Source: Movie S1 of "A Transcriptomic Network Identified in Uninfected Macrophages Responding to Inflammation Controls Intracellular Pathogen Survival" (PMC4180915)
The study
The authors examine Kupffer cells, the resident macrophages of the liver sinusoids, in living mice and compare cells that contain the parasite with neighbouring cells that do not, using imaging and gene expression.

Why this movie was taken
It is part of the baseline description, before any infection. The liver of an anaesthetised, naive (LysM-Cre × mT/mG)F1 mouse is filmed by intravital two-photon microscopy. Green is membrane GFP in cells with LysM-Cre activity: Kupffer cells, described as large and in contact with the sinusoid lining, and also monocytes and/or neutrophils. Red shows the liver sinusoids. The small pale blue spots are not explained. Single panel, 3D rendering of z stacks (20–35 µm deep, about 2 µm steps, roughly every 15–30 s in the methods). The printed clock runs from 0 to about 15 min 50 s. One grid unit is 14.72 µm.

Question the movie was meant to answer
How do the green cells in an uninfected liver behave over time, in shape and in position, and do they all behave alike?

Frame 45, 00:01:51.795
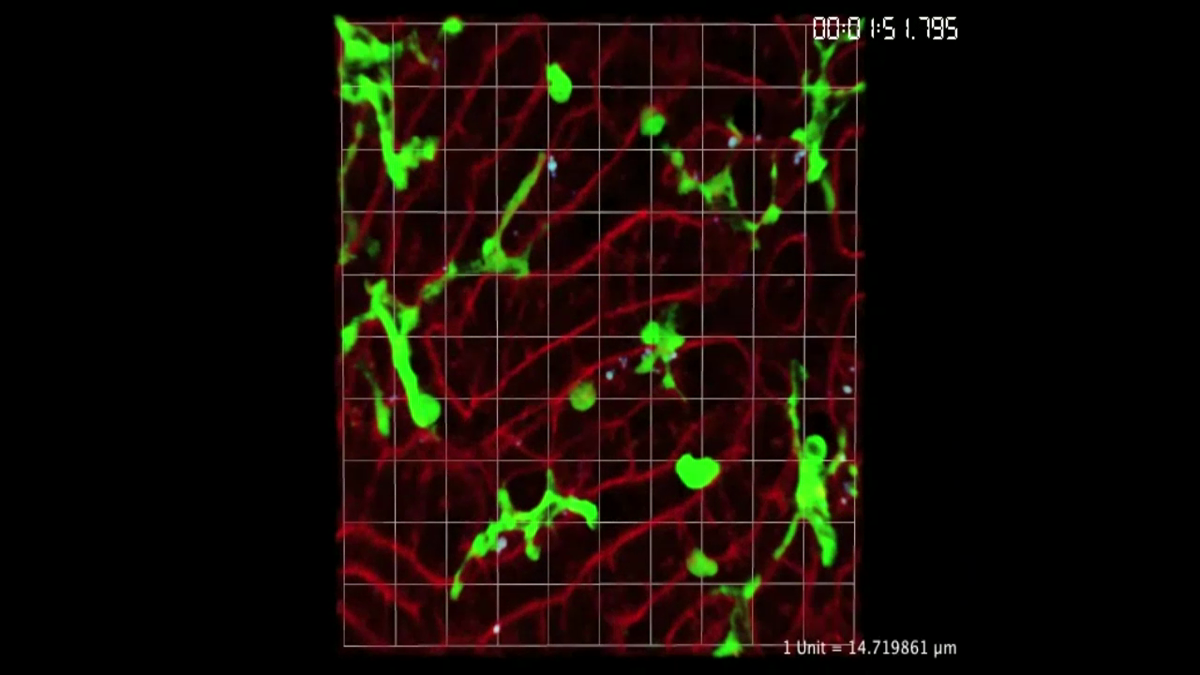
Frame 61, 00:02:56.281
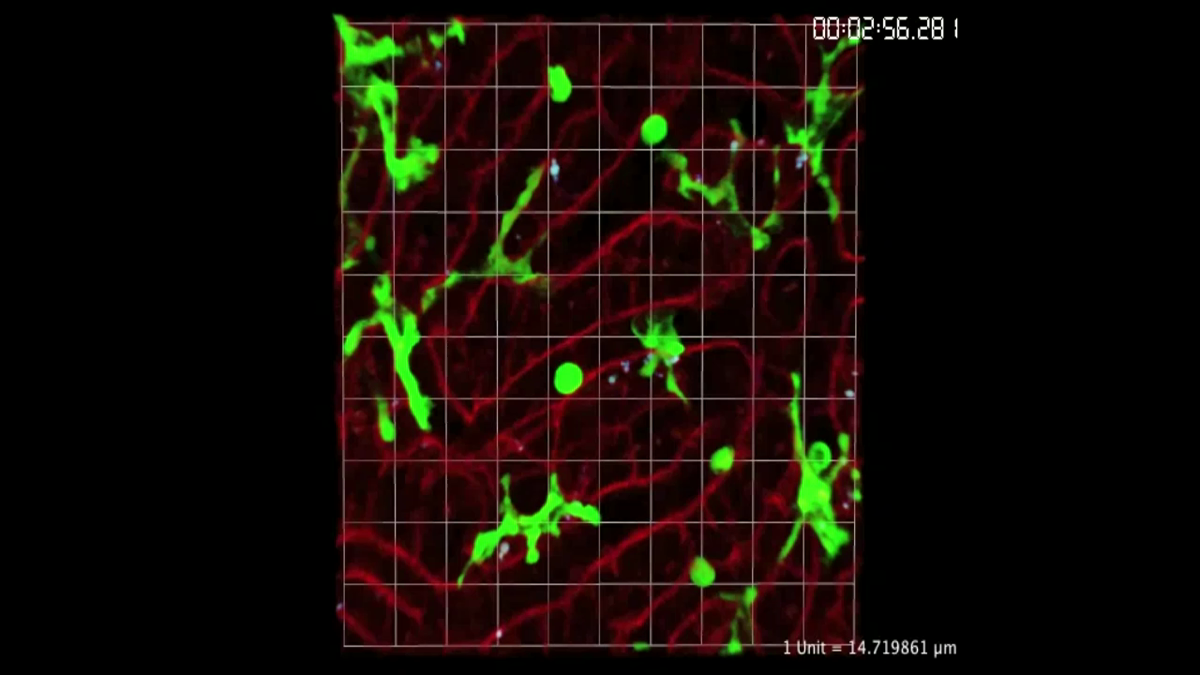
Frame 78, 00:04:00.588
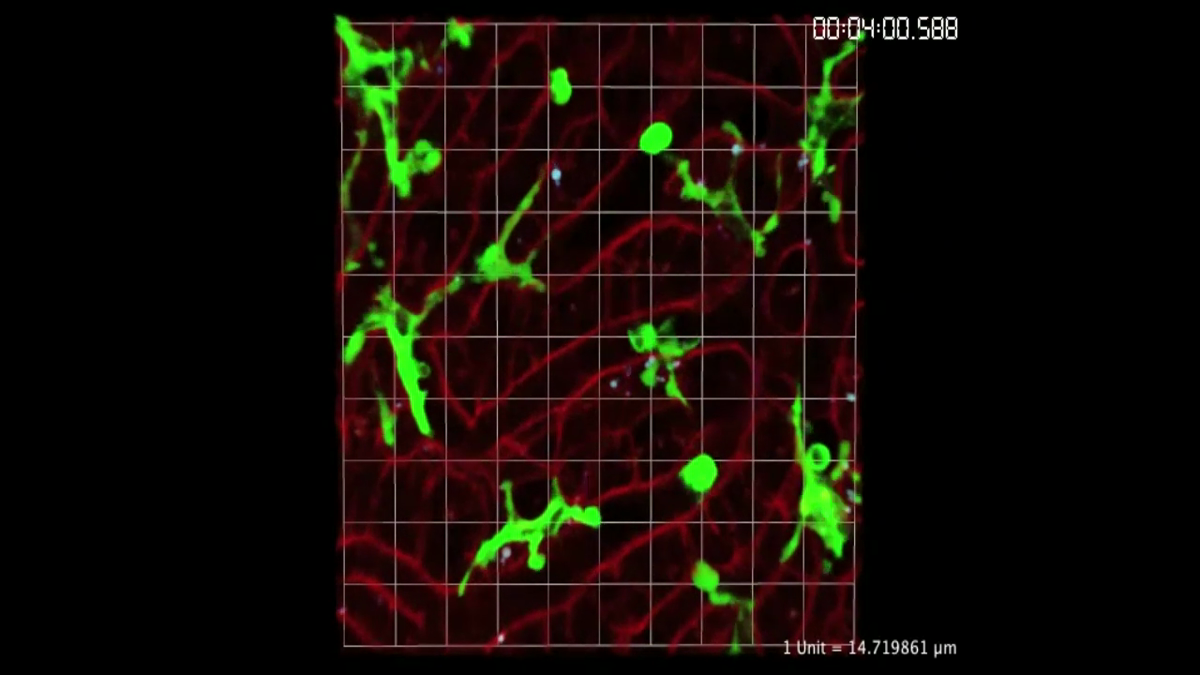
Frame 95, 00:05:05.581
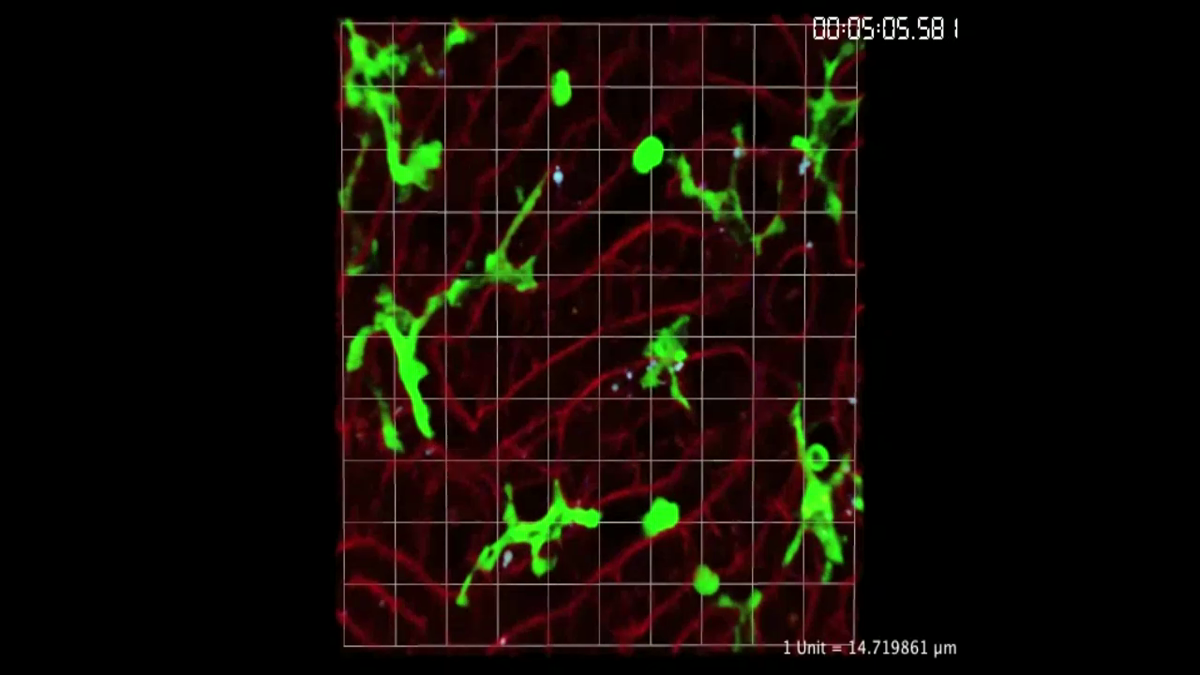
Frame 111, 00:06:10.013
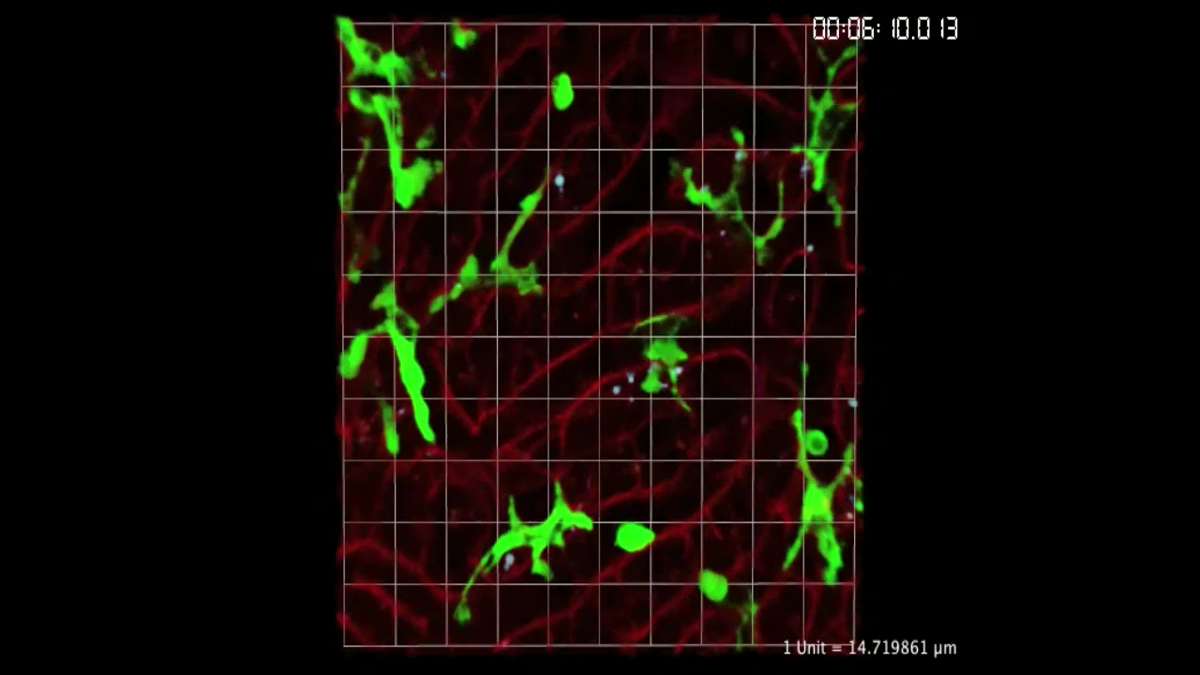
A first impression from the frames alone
Fast moves of compact cells share one direction; displacements the other way are slow. Seen: the cell released from the central branched cell (7:40-8:06), the cell near the upper-right branched cell (7:40-8:31), the lower-edge cell (8:57-10:27), the rounded body that appears to reach the right-hand branched cell (about 6:35-7:01) and the late creeper (14:20-15:50) all shift the same way along the vessel grain. The clear reverse moves are the crawler's return leg (about 3:00-6:10) and the late slip of the long-arrested cell (14:07-15:24), both gradual. Inference: fast moves follow blood flow, while slow moves against it need active adhesion and crawling, so direction plus speed could separate carried from self-propelled cells without a second marker. There are few tracks, and the linking of fast jumps is uncertain.

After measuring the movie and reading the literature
Only the fastest liver-cell jumps share one direction
In one field of an uninfected mouse liver, the fastest jumps of six out of six small round immune cells that could be linked went the same way along the vessels, with one unlinked event that may be a seventh going the other way, while ordinary crawling went both ways; blood flow was not measured.

The first reader proposed that small round green cells in a resting liver move fast only one way along the vessels, presumably with the blood, and slowly the other way. Flow direction, the key test, cannot be measured in this movie, and the second movie has no usable tracks. What follows is about direction and speed only.

I took the 79 real time points, undid the display stretch, subtracted a drift of about 9 by 5 µm, and tracked nine compact cells. Six of them have a step above 18 µm/min, and in six of six it runs up and to the right along the vessel grain: the crawler, two upper-right cells, the cell released from the central branched cell, the lower body and, barely, the lower-edge cell (p = 0.03). Automatic linking alone gives six forward steps and none in reverse, from five cells; it misses the lower body.

Several things weaken this. A body at the foot of the right-hand cell at 808 s, followed by one 35 µm to its left at 821 s, is either two cells or a fast reverse jump; counted, it gives six of seven, p = 0.13. Ordinary steps also lean forward, 16 to 10 between 8 and 18 µm/min, so five or six agreeing cells would arise with a chance of about 0.09 or 0.05. The crawler's last step has a doubtful link, and its early outward steps were sampled faster than its return.

The slow half of the claim does not hold as written. The crawler went out at 9.2 and came back at 8.8 µm/min, with return steps of 12-17 µm/min. The late creeper and the lower-edge cell, listed as fast movers, average 4.6 and 3.6 µm/min. Ordinary speed does not report direction.

A simple reading is that these leukocytes crawl on the vessel wall either way and sometimes slip downstream. Slipping, and up-right being downstream, are inferred. Re-arrest after a jump is clear in one cell; three others are soon lost from view. At below 1 µm/s these are not freely carried cells.

The paper calls the cells rapidly moving and plots one mean velocity per cell, without direction. Nearest in print, monocytes in uninfected liver sinusoids crawl regardless of flow direction at 2-21 µm/min while another subset transits rapidly; liver T cells are described as crawling or floating. So this is a weak new case of a known kind. A plasma tracer in the same field, with faster imaging, would settle the sign.

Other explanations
1. Small sample, general forward lean and linking error, about 30%. For: chance of 0.05-0.09 given the lean; p = 0.13 with the 808-821 s event; lookalike cells. Against: counts unchanged between 13 and 20 µm gates.
2. Active fast migration, downstream or toward a cue, about 15%. For: such speeds overlap arterial patrolling at 36 µm/min. Against: the largest jumps last one or two intervals; not otherwise tested.
3. Stage drift or display scaling, under 3%. Drift averages under 1 µm/min and runs down-right, not up-right; removed.
4. Tissue pulsation or depth change, about 3%. Bodies do fade with depth, but fixed neighbours do not jump.

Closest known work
Nearest: PMC4072804, opened: uninfected mouse liver sinusoids; CX3CR1-GFP+ Ly6C-low monocytes crawl independently of blood-flow direction at 2-21 µm/min (mean 7), while Ly6C-high cells transit rapidly. Same two behaviours, organ and speed range. Differs: other reporter, and the modes belong to different subsets. Left as new: only a hint that the sign of the fastest steps is shared in one field.
PMC10556561, opened in part: cites the authors' earlier finding that liver CD8 T cells crawl or float with the blood, giving rare large displacements. Other cell type.
PMC7527534, opened in part: iNKT cells crawl liver sinusoids without directional bias.
PMC5742122, opened in part: patrolling with or against flow, flow bias as a metric, velocity threshold to separate rolling; neutrophils show a downstream bias. Other vessels.
PMC8485030, opened in part: microvascular crawling independent of flow, proposed Levy-like phases.
PMC5958313 and PMC3743839, opened in part: liver leukocytes, nothing on direction against flow in the passages read.
PMC1073691 (NKT patrolling): not in the open collection.

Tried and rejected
Drift as the cause: measured, too slow and in another direction. Anisotropic display: corrected. Linking gate: swept 6-30 µm; both extra fast links at 30 µm (one forward, one reverse) rejected as false. Claim that reverse motion is slower in general: rejected, crawler legs equal. Control movie: no usable tracks. Central-left cell's jump of about 23 µm up-right (202-215 s) and the creeper's arrival from the left Kupffer cell tip (834-847 s) point forward, but the body merges with or emerges from a branched cell, so neither is counted. The first upper-right cell's possible second jump (318-331 s) is also left out: the body shrinks from about 70 to 30 µm². Not run: resampling the early stacks to 12.9 s, and a per-vessel test in 3D.

